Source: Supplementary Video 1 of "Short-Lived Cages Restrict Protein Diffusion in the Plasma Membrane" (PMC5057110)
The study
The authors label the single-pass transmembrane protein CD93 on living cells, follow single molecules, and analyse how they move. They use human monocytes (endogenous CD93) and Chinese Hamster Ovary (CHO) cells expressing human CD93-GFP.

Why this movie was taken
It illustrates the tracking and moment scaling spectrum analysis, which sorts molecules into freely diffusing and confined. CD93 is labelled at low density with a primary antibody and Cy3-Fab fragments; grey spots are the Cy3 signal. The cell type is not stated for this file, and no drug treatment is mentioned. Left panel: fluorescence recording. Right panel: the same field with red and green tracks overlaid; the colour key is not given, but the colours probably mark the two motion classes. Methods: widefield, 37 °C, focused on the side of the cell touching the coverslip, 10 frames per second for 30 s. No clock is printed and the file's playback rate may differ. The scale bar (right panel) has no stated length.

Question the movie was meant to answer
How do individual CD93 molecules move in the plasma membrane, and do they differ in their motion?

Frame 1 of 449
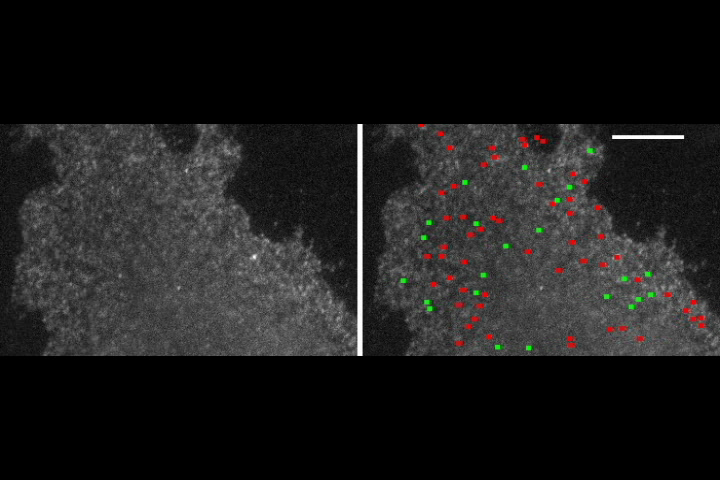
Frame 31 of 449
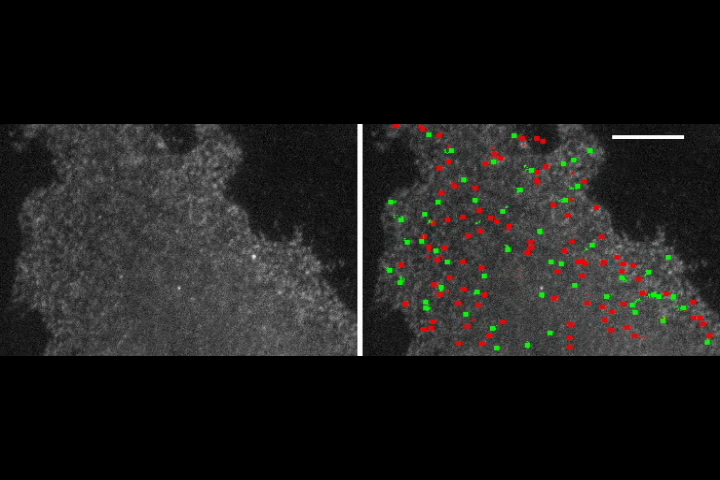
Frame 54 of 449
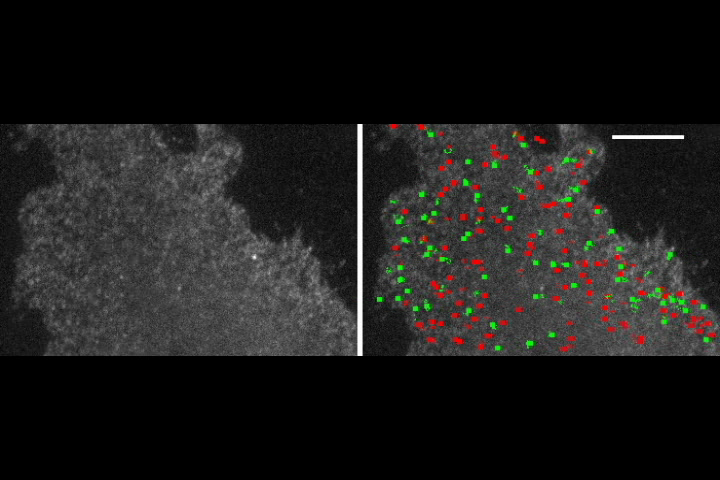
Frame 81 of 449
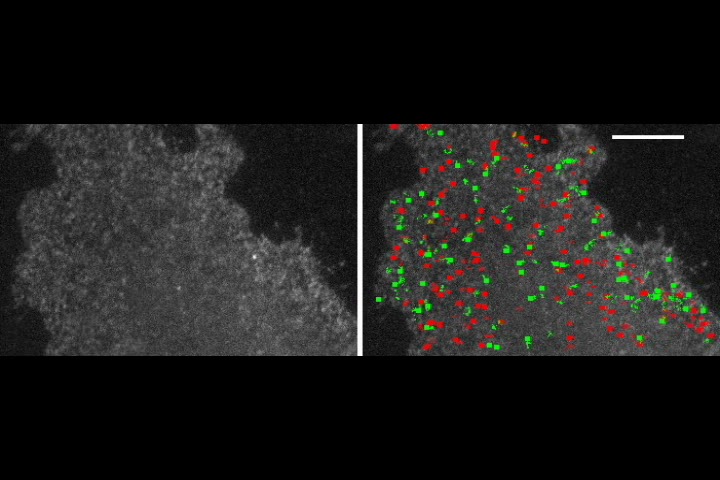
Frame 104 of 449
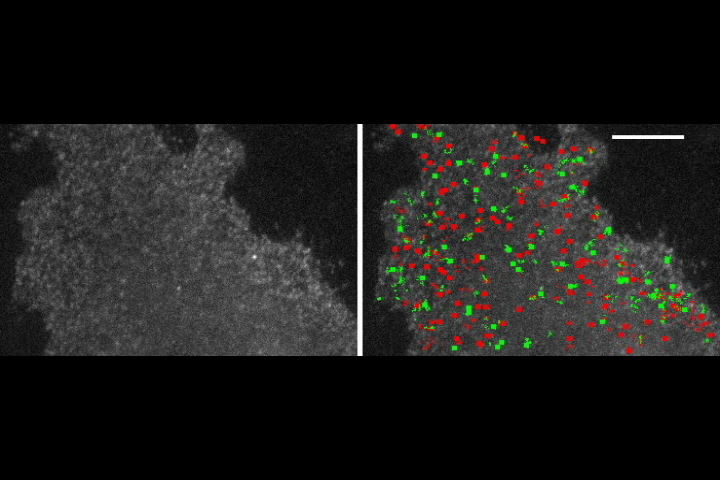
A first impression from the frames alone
The free class itself spreads less than simple diffusion predicts. The notes measured about a fourfold rise in free-class mean squared displacement from 0.1 to 1 s, and about sixfold from 0.1 to 2 s. Ideal Brownian motion without localisation error would give tenfold and twentyfold. Localisation error and coarse overlay positions inflate the shortest lag and may explain most of the gap. An error floor fitted to the first ratio still predicts slightly more than sixfold at 2 s, although the two ratios may come from different track samples. The free class may therefore contain hindered molecules, such as CD93 hopping between leaky corrals, rather than forming a clean second population. This would make CD93 mobility a continuum that the two-colour split hides.

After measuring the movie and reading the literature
"Free" CD93 is not quite freely diffusing
In this one cell, membrane proteins marked as free spread less over time than simple diffusion predicts; most of the shortfall can be produced by coarse, whole-pixel marker positions, the remaining effect is only borderline here, and the paper already states and plots it from better coordinates.

Whether the CD93 molecules called free really diffuse freely cannot be settled from this movie alone: it shows one CHO cell, the authors' coordinates are not available, and my test for a real effect is significant in only some subsets. The paper's own curves decide it.

The first reader saw that molecules painted green (free) spread only fourfold from 0.1 to 1 s, where simple diffusion gives tenfold. The numbers hold. The file stretches 300 recorded frames to 449; with duplicates and blends removed, 244 green tracks rise 3.93-fold by 1 s and 6.20-fold by 2 s.

The ratio is weak evidence. One-frame marker movements peak about one pixel apart, so positions are rounded to whole camera pixels. Brownian molecules simulated with rounding and jitter chosen to match the observed floor rise 4.1-fold. How much of that floor is rounding and how much my decoding is not separated.

A test that ignores constant error asks whether the curve bends. With the same tracks at all lags, the later slope is 0.84 of the earlier in 232 tracks and 0.76 in 157, outside the simulated Brownian range of 0.92-1.11. In the 96 and 45 longest tracks it is 0.94 and 0.98, not different from 1; the error-corrected exponent excludes 1 in one of four subsets. Pooled early tracks, where trails are few, are also not significant (0.88, 0.68-1.02).

The paper already reports the effect: molecules classed as free were in fact subdiffusive from 0.2 to 2 s, with exponent 0.83 in monocytes and a bending CHO curve. The CHO legend prints 0.48 where the line looks like 0.84.

The cause is untested here. Published free-class caging is unchanged by actin drugs and weakened by cholesterol depletion, which favours the authors' cages over leaky actin corrals. In my tracks, however, the step correlation persists to 1 s (0.16), unlike theirs.

What is left of the reader's idea is heterogeneity. Of 154 green tracks 37 are nearly flat, against 5-19% in Brownian simulations; the widest spread of diffusion coefficients reaches 25% and so nearly accounts for it. The initially slow half later rises 1.47-fold in the median yet 3.65-fold in the mean, which no single simulated spread reproduces. Residual trail detections may contribute, and the red/green comparison kept too few green tracks to show one peak or two. Graded receptor mobility is described elsewhere.

Verdict: observation confirmed, largely explainable by position error in this file, real part already in the source paper, continuum undecided.

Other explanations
A. Pure Brownian free class plus error. FOR: reproduces ratio and floor; K includes 1 in 2 of 4 subsets and the exponent in 3 of 4. AGAINST: K at n=157 and 232; published bend; excess of flat tracks unless diffusion coefficients are very widely spread. About 20%.
B. Near-confined tracks inside the free class. FOR: 37 of 154 flat tracks; the 48 initially slow tracks later rise only 1.47-fold in the median, below Brownian 1.9-2.8 (medium spread) and at the edge of 1.47-2.06 (wide). AGAINST: their mean rises 3.65-fold with K 1.12, above the wide-spread simulation (1.8-2.97), so no single Brownian spread fits, but nor are they all confined; flat tracks are 8 of 48 before step 60 and 17 of 51 at steps 100-200, so leftover trail detections may add some; a simulated 25% Brownian/75% permanently corralled mix after sorting gave K 0.98. About 25%.
C. Hopping between leaky actin corrals. FOR: 0.4-0.6 um corrals with 2-5% crossing give K 0.58-0.76 in a sorted free class; the 0.4 um, 5% case gives K 0.78, exponent 0.76. AGAINST: its ratio is 3.2, below observed 3.9; published free-class cage strength does not change with actin drugs. About 15%.
D. The paper's cages. FOR: above, and free cage strength about 0.34 at 0.1 s fading by about 0.5 s. AGAINST: in my tracks it starts at 0.34 but is still 0.16 at 1 s, where the paper has about 0.03; position error also produces it, so mine is no support. About 40%.
E. Tracker artefact. The loose detector caught painted trails (44 to 68 detections per frame) and gave K 0.69; strict stays at 41-45.

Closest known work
Nearest: PMC5057110 (source; opened, text, all figures, supplement): same protein, cell line and movie, same finding from original coordinates; attributes it to cages. Left as new: only the untested idea that the two classes form one continuum, and the note that this overlay is rounded to whole pixels.
PMC6086833 (passages read): acetylcholine receptor in CHO cells, exponents in five bins, free walks broken by confinement; cites the source paper. Same idea of graded mobility; its free portions are Brownian.
PMC5481838 (passages read): short transmembrane protein in T cells, heterogeneous and subdiffusive, exponents 0 to about 1.5, localisation correction. Same question; different cell and protein.
PMC4334513 (passages read): bias when fitting MSD with measurement error; method only.
PMC5586345 (passages read): MET receptor immobile/confined/free; no test of the free class seen.
PMC5500227, PMC4463942 (search abstracts only): actin-fence compartments; exponents with measurement error.

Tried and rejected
Chroma-only positions: colour is stored at quarter horizontal resolution and biases x. Loose detection: caught trails; its MSDs and moment-scaling slopes, including "67% below Brownian threshold", are not used. First hop simulation (25% crossing) too leaky to bend; replaced in checks. First refinement script gave no output. Pooled 3 s points dropped, since different tracks survive. Red/green slope test for two peaks: two components favoured in the pool (BIC 29.2 against 53.4) but also in red alone (16.9 against 35.7), with 17 green tracks, so uninformative. Median-track K is lower (0.45-0.88) but has no matched simulation, so not used. Raw-spot relocalisation not attempted. CD36 search found nothing relevant.

